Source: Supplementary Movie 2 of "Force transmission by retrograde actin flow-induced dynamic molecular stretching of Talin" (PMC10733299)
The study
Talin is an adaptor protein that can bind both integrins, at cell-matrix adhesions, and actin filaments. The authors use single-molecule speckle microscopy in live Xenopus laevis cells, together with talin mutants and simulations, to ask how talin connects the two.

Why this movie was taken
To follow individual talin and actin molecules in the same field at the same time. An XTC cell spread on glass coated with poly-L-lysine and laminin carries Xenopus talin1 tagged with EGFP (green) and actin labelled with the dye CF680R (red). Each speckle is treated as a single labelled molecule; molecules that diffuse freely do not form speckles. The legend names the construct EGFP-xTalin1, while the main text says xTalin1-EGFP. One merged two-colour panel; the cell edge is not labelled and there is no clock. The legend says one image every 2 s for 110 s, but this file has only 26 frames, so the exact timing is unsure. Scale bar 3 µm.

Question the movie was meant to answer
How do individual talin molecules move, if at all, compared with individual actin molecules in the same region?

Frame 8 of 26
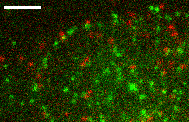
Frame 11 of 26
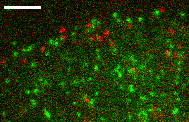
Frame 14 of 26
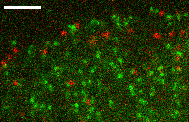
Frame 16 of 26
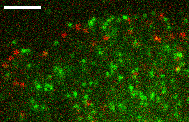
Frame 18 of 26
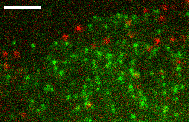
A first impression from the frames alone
One actin speckle flows for about 20 frames with talin repeatedly on or beside it. Seen: an actin speckle can be followed from about frame 7 to frame 26, moving inward about 1.2 µm at a nearly even pace of about 65 nm per interval. Talin signal touches or overlaps it in many frames (7-11, 15, 18-23, strongest in 19) but is weak in others (14, 24, 26), and it changes side. Established: actin speckles in XTC lamellipodia turn over continually, with a wide range of lifetimes. Inference: the filament or bundle here may be unusually stable and visited by successive talins, rather than carrying one permanently bound talin. Repeated binding would let talin spread load over short contacts, or talin-rich bundles might be protected from disassembly.

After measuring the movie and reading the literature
Flowing actin passes a fixed talin spot
One labelled actin molecule drifts inward past a talin spot that stays fixed, then has talin signal on it for about five frames; across 37 tracked actin molecules talin lies on actin no more often than in nearby windows, and actin in contact with talin disappears as often as actin without it.

The first reader saw one actin speckle travel inward for about 20 frames with talin repeatedly on or beside it, and suggested a stable filament visited by successive talins.

The actin part is right: one bright speckle moves about 1.3 µm over frames 7-26, visible in all 20 frames, with no dropout and no other detected actin within 19 px.

The talin part has two causes. In frames 7-15 the neighbouring talin stays at the same place in 9 of 9 frames while actin flows from above it to below it. It is there from frame 1, holds until frame 22, and vanishes within about two frames. Talin 'changes side' because actin passes it. In frames 18-22 there is talin signal on the actin position; a moving template fits modestly better than a static one. That is one episode. Whether talin sits on the same filament is not resolved, and whether the fixed spot is adhesion-bound talin or stuck to glass is unknown.

Tests of the repeated-visit idea. For it: talin on this track is borderline above offset windows (p about 0.05) and highest of 26 time shifts, though nearby shifts are almost equal; tracks deeper than 60 px show an excess (13 tracks, p 0.04), mostly due to this track, since without it the figures are 4.6% versus 3.0 +/- 2.9%. Against it: the track was picked by eye; over 37 tracks talin is on actin in 3.9% of frames versus 3.6 +/- 1.4%, although injected co-moving talin is detected; and such a run turns up in 12.5% of null sets.

Tests of protection. Actin disappears after 7 of 46 detections with talin contact and 44 of 251 without (p 0.83); track length does not follow talin. A small effect remains possible. Talin depletion with actin lifetimes, the decisive test, cannot be run on these movies, and Fig. 3 reports only actin speed.

The source paper supplies the components: half of talin speckles are stationary while actin flows, others flow briefly with it, and 56 actin speckles move steadily over adhesions. It does not, in what I read, follow talin along one actin speckle. The long track is ordinary too: mean actin lifetime is 32.9 s in lamellipodia and much longer in stress fibres. The track lasts at least 76 s if the file keeps every second image, an inference from Movie 1's 31 frames for 120 s.

Conclusion, for this one cell: ordinary flow past a fixed talin spot plus one brief talin contact.

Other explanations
1. Repeated visits of successive talins to one unusually stable filament: about 5%. For: talin within 4 px in 16/20 frames, p 0.05-0.12. Against: frames 7-15 are one fixed spot (9 of 9 frames); only one episode follows actin; two actin tracks lasting all 26 frames have 0% talin frames, though they lie nearer the edge.
2. Talin contact protects actin: about 3%. For: stress-fibre actin is long-lived and this track lies among talin streaks. Against: disappearance 7/46 with contact, 44/251 without, p 0.83; interior 5/30 versus 25/116, p 0.62; no span correlation. Small effects are not excluded; the hazard test had no injected positive control.
3. The fixed talin is picked up by the passing actin (stationary-to-flowing switch, in the paper): about 10%, compatible with the main reading. For: the episode starts just after actin passes. Against: signal remains at the fixed place through frame 22, so at least two talins would be needed.
4. Chance overlap also in frames 18-22, talin on a neighbouring filament: about 30%, compatible. For: 12.5% look-elsewhere rate.
5. Linked speckles, bleed-through: rejected.

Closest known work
PMC10733299 (source, opened in passages): nearest. Same: fixed talin beside flowing actin, short flowing contacts. Differs: does not follow talin along one actin speckle. PMC5539718 (opened in passages): CF680R-actin is photostable for minutes; mean XTC lamellipodial filament lifetime 32.9 s, filopodia 79.3 s, most stress-fibre actin half-life 5 min, so a long actin track is ordinary; no talin. PMC9252579 (opened in passages): actin speckle lifetimes explained by severing and annealing; no talin. PMC10479399 (not opened): preprint of the source. PMC11532549, PMC7682986 (not opened, abstracts only): talin-vinculin effects on actin assembly or bundling in vitro. Left as new: nothing positive; only a small negative test in one cell (37 tracks).

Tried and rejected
Linked speckles: rejected. Bleed-through: rejected. Population excess of talin on actin: none in 37 tracks, with injected control; interior-only excess depends mostly on the target. Longer actin life with talin: none. Clock from Fig. 1e: no convincing match. Movie 1 as replicate: no actin channel; its talin tracks include both fixed and directional runs.

